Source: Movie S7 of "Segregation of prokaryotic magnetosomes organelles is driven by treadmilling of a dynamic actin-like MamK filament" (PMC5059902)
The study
The authors use live fluorescence imaging, photobleaching, photoconversion and electron microscopy to study how the magnetotactic bacterium Magnetospirillum gryphiswaldense (MSR) positions and divides its chain of magnetosomes, and what the actin-like protein MamK and its partner MamJ do in this.

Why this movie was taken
It is part of the photobleaching analysis of MamK filaments. Grey signal is mCherry-MamK. Part of the filament signal in each cell was bleached with a 561 nm laser pulse between the first and second frame. Five panels, one cell each. Top, left to right: MSR wildtype (fusion expressed from the chromosome), ΔmamK (fusion on a plasmid), and MSR-1B (lacks most magnetosome genes). Bottom: MSR ΔmamJK (lacks MamJ and native MamK), then Escherichia coli, which has no other magnetosome proteins. One frame every 30 s for 10 min, played at 7 fps. Scale bars 1 µm; bar length differs between panels.

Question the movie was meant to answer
After part of a MamK filament is bleached, does the fluorescence pattern along the cell change over time, where and how, and does this differ between strains?

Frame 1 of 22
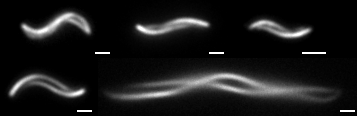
MamK, a bacterial actin, polymerises with ATP into filaments that bundle into a cytoskeletal track running the length of the cell. In wildtype *Magnetospirillum*, this track works with MamJ, which links magnetosomes to it, to hold the magnetic crystals in one chain, bring that chain to midcell and share it between daughters. In vitro, ATP hydrolysis by MamK drives filament turnover, so the track could be a moving or renewing structure rather than a fixed scaffold. Bleaching part of it will mark a stretch of subunits. A mark that fills in place would point to subunit exchange along the polymer. One that travels would mean the polymer itself moves, for instance pushed by growth at one end. The strains ask whether native MamK, MamJ or other magnetosome proteins are needed.

Before the bleach, MamK is assembled in all five cells, with mCherry-MamK concentrated in continuous, nearly end-to-end bundles and little diffuse signal. The bundles follow the curved, helical *Magnetospirillum* bodies and separate into two strands in places, most clearly in ΔmamJK. The *E. coli* cell, about 16 µm long and so probably blocked in division, carries long strands that cross or meet and part again. MamK therefore needs no other magnetosome protein to form filaments, but one still frame cannot show whether they are dynamic.

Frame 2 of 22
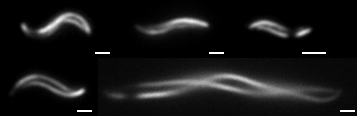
The laser pulse has destroyed mCherry fluorescence on part of the MamK track in each cell. It has probably left the polymer itself in place, since faint signal still follows the old path in ΔmamK and ΔmamJK. Wildtype, MSR-1B and *E. coli* now carry an internal gap near one pole with labelled MamK on both sides. In ΔmamK and ΔmamJK the mark includes the polar end, so only its inner edge borders bright filament.

The loss stays mostly local. A freely diffusing protein would mix along a cell this small within seconds, well inside the 30 s frame interval, blurring the mark and dimming the whole cell. The distinct edges, clearest in MSR-1B, therefore show that most labelled MamK is held in filaments, whichever partners are present. The half of each cell far from the mark dims by only about 10–15%, which could reflect stray bleaching or a small unpolymerised pool that shares its bleached subunits. This frame sets the starting position of each mark; it cannot yet separate exchange from movement.

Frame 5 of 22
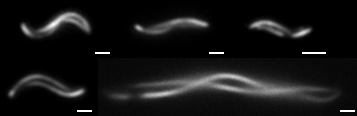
MamK behaves like a treadmilling polymer: it gains subunits at the bleached pole while older polymer shifts toward midcell. In ΔmamK and ΔmamJK, fresh mCherry-MamK appears at the dark tip within 30 s, then brightens and lengthens inward. Sliding of the adjoining bright bundle could not put label beyond the mark first, so unbleached subunits, probably from a soluble pool fed by disassembly elsewhere, are joining at or near the pole.

The internal marks agree. In MSR-1B and *E. coli*, both edges of the gap move toward midcell together, by roughly 0.13 and 0.3 µm in 90 s, and the polar piece follows without leaving a break. In a free treadmilling filament the old subunits stay where they are while the ends move on. A mark that travels therefore suggests that the growing end is held near the pole, so that each added subunit pushes the filament inward. Wildtype's polar piece also extends inward, while its gap shifts and becomes shallower, perhaps because overlapping strands move differently.

Since *E. coli* does this too, neither MamJ nor other magnetosome proteins are required.

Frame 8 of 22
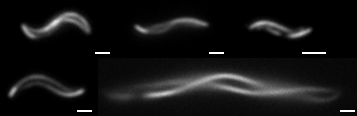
MamK keeps adding labelled subunits near the marked pole and carrying its older, bleached polymer toward midcell. The polar spot has grown into a short bright filament that gains about 0.45 µm in 90 s in ΔmamK and 0.3 µm in ΔmamJK, or 0.2–0.3 µm/min. The stretch just inward stays dim, and in ΔmamK it now reaches almost to midcell. Exchange all along the filament would have filled it in place, so subunits probably join mainly at the polar end.

In MSR-1B, the polar piece advances about 0.14 µm and the cut end of the facing strand retreats by the same amount, so the gap in this strand travels as a unit. The strand alongside does the opposite: it extends across the marked zone toward the marked pole, as expected if it grows from the other pole. Wildtype's polar piece also extends inward, so native MamK and MamJ do not block the flow. In *E. coli*, the gap's inner edge moves about 0.2 µm, while the polar piece is leaving focus.

Steady growth needs disassembly elsewhere to resupply subunits. The unbleached half has faded to about 50% of its starting signal in ΔmamK and ΔmamJK, which may reflect imaging bleaching as well as turnover.

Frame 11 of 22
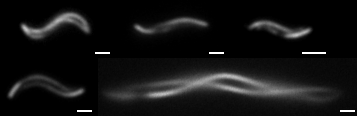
MamK keeps treadmilling, with newer polymer extending from the marked pole at a pace that differs between cells. In 90 s the polar filament gains about 0.45 µm in ΔmamK and 0.35–0.4 µm in ΔmamJK, but only 0.1–0.15 µm in MSR-1B. MSR-1B's gap has moved steadily but slowly since the bleach, at about 0.09 µm/min by its scale bar. This short cell may turn its polymer over more slowly. However, its strands look no thicker than the others' despite the longer bar, so the scale is uncertain and the difference may be smaller.

Wildtype now shows the flow well: one strand's inner tip advances frame by frame, about 0.5–0.6 µm in all, while a second strand alongside fills in and links the pole to the main bundle. Its gap is therefore closing partly because labelled strands overlap the bleached one, which could hide a moving mark.

In ΔmamK, the two strands behave differently. On one, the bleached stretch moves on inward ahead of the polar filament. On the other, the bright end of the facing strand has begun to move the opposite way, about 0.2 µm toward the marked pole, and so narrows the dim zone.

In *E. coli*, the gap persists and shifts about 0.15–0.2 µm toward midcell. The polar piece sharpens, then blurs, so its earlier fading was mostly focus.

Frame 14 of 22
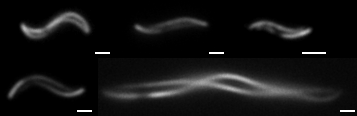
MamK strands rooted at opposite poles now move past each other, most clearly in ΔmamK. There, the facing strand's bright end advances roughly 0.8 µm toward the marked pole in 90 s, while on the other side of the bundle the polar filament gains about 0.45 µm in the opposite direction. Both then lie side by side across the stretch that was bleached. The facing strand moves faster than the polar filament, so sliding or twisting of the strands may add to its growth.

In MSR-1B, the advancing piece likewise lies beside a strand coming from the other half of the cell, and gains only about 0.1–0.15 µm. This supports the idea that overlap helps to hide the mark. The bundles probably contain filaments of opposite polarity, with new polymer entering from both poles, though the frames do not resolve single filaments. In ΔmamJK, the polar filament gains about 0.3 µm, still near 0.2 µm/min.

Wildtype's lower strand extends inward by about 0.3 µm, while its upper strand's tip barely moves, so strands in one bundle seem to behave independently.

In *E. coli*, the inner edge shifts only about 0.1 µm and the gap narrows slightly from the polar side, partly through refocusing.

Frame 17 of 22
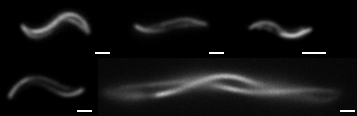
MamK polymer keeps flowing toward midcell, and in MSR-1B its strands also change how they bundle. *E. coli* shows the flow clearly: the inner edge of its gap moves about 0.4 µm in 90 s and stays fairly sharp, so its slow shift last time was brief or reflected focus. The polar piece blurs out of focus, so its own advance cannot be followed reliably.

In MSR-1B, the advancing strand's tip gains only about 0.1 µm, while the strand alongside closes up to it and the two become one bright bundle. Lateral attraction between filaments probably drew them together, though rotation of the bundle could look similar. The total signal at this end of the cell hardly changes, so the brightening reflects gathering of existing polymer more than new assembly.

The polar filament gains roughly 0.25 µm in ΔmamK and 0.3–0.4 µm in ΔmamJK, whose boundary is softer but still plain. In wildtype, labelled strands now run continuously through the marked region, so overlap and regrowth hide most of the mark. Only a shallow step on the lower strand remains, about 0.3 µm further inward.

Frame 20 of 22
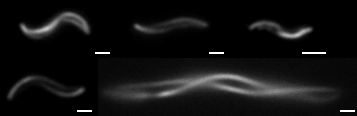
MamK polymer is still flowing toward midcell about 9 min after the bleach, in *E. coli* and in ΔmamJK. In *E. coli*, the gap's inner edge moves roughly 0.3 µm, and the polar piece reaches a similar distance inward behind it, though refocusing may add to that. The gap has travelled about 1.5 µm in total and has become shallower, but it has not closed. Subunit exchange along the strand must therefore be slow compared with end-growth and transport, although focus and overlapping strands may add to the shallowing.

ΔmamJK's polar filament keeps extending, by about 0.2 µm in 90 s, and its front is still about twice as bright as the polymer ahead. Growth without MamJ or native MamK therefore lasts through this interval. In ΔmamK, the polar filament also reaches further along its side of the cell, but its front is now faint where the paired strands overlap.

In MSR-1B, the merged bundle holds its place and its inner tip gains less than 0.1 µm. Wildtype's brightest stretch settles between the marked pole and midcell, while the faint step on its lower strand lies further in, near midcell. Strand overlap makes both cells poor reporters of flow, so a lost mark here does not mean turnover has stopped.

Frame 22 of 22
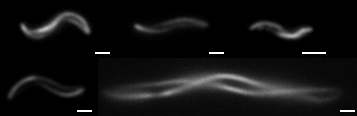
MamK polymer is still moving toward midcell at 10 min. In *E. coli*, both edges of the gap move inward by roughly 0.2 µm in 60 s, in line with the earlier rate. The gap remains visible but is shallower, as the polar piece sharpens and the bright strand ahead of it dims; focus, overlap or slow exchange could each contribute. In ΔmamJK, the polar filament gains about 0.25 µm, so its growth of about 0.2 µm/min has continued with little change since early after the bleach. MSR-1B, ΔmamK and wildtype show no clear displacement beyond small shifts between strands.

Over the whole movie, the bleached stretch moved from near the pole toward midcell while labelled polymer grew behind it, in every strain while the mark could be followed. MamK therefore probably treadmills on its own, without MamJ or other magnetosome proteins. This contrasts with the related species AMB-1, where MamJ and its paralog LimJ are required for MamK turnover (PMC10653835). In wildtype, MamJ could couple magnetosomes to this flow and let it carry the chain to midcell, but no magnetosomes are visible here. Strands moving the other way in ΔmamK and MSR-1B suggest that polymer also enters from the opposite pole, although that pole was never marked directly.

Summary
MamK, a bacterial actin, forms bundled filaments running nearly the length of each cell. The bleach, seen in frame 2, marked older polymer near one pole without visibly breaking the track. Within 30 s, labelled MamK appeared at the darkened tips of ΔmamK and ΔmamJK. By frame 5, about 1.5 min after the bleach, the internal gaps were shifting toward midcell in MSR-1B and *E. coli*, with both edges moving together. The polar filaments then lengthened by about 0.2–0.3 µm/min in ΔmamK, ΔmamJK and wildtype while the older, bleached polymer ahead moved inward. This fits treadmilling with the growing end held near the pole: subunits join there, push the filament inward and must leave elsewhere, although no disassembling end was resolved.

By frames 8–17 (about 3–7.5 min), neighbouring strands moving toward the marked pole overlapped the mark in ΔmamK and MSR-1B, and overlap also hid most of wildtype's gap. ΔmamJK's polar filament kept growing to the last frame, reaching about 2 µm. In *E. coli*, the gap's inner edge travelled about 1.6 µm by 10 min, becoming shallower but still visible. In wildtype, MamJ could couple magnetosomes to this flow and so move the chain.

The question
Yes, the pattern changes. The bleached stretch moves from near the pole toward midcell, and labelled MamK extends behind it from the pole. This can be followed in frames 2–22 for ΔmamJK and *E. coli*, to about frame 17 for ΔmamK and MSR-1B, and more faintly on one strand in wildtype. All five cells share this direction, so MamJ, native MamK and other magnetosome proteins seem dispensable for it. This differs from the related species AMB-1, where MamJ and its paralog LimJ are required for MamK turnover (PMC10653835). Rates are about 0.25 µm/min in wildtype and ΔmamK, 0.2 in ΔmamJK, just under 0.2 in *E. coli* and about 0.09 in MSR-1B. MSR-1B is the slowest, but its scale bar may be too long for its panel, because its strands look no thicker than the others', so the true difference may be small.

The movie answers clearly that the pattern moves, but only partly how strains differ: there is one cell per strain, overlap and focus blur the later frames, and the opposite pole was not marked.

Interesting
First, MamK's growing ends lie toward the marked pole even in *E. coli*, which lacks magnetosome-specific polar factors. Filaments might orient themselves against the cell end, or bind a conserved polar feature. I am fairly sure of the direction, but the cause is a guess. Marking both poles, and repeating this in spherical or branched *E. coli*, would test it.

Second, strands move in opposite directions side by side. In ΔmamK, the facing strand's end advances about 1 µm toward the marked pole between frames 8 and 14, while the polar filament grows the other way; in MSR-1B, one strand retreats with the gap while its neighbour extends across it (frames 5–9). This suggests antiparallel bundles fed from both poles. Confidence is moderate, because single filaments are unresolved, and the ΔmamK strand moves faster than the polar filament grows, so sliding or twisting may contribute. Photoconverting each pole's polymer separately under super-resolution would tell these apart.

Third, MSR-1B's strands merge into one bright bundle by frame 17, and it persists to frame 22. Lateral attraction could zip filaments together and perhaps slow their flow, since the inner tip moves less than 0.1 µm afterwards. Confidence is low, because rotation could look similar. Three-dimensional imaging, and purified MamK with varied crowding, would separate these.

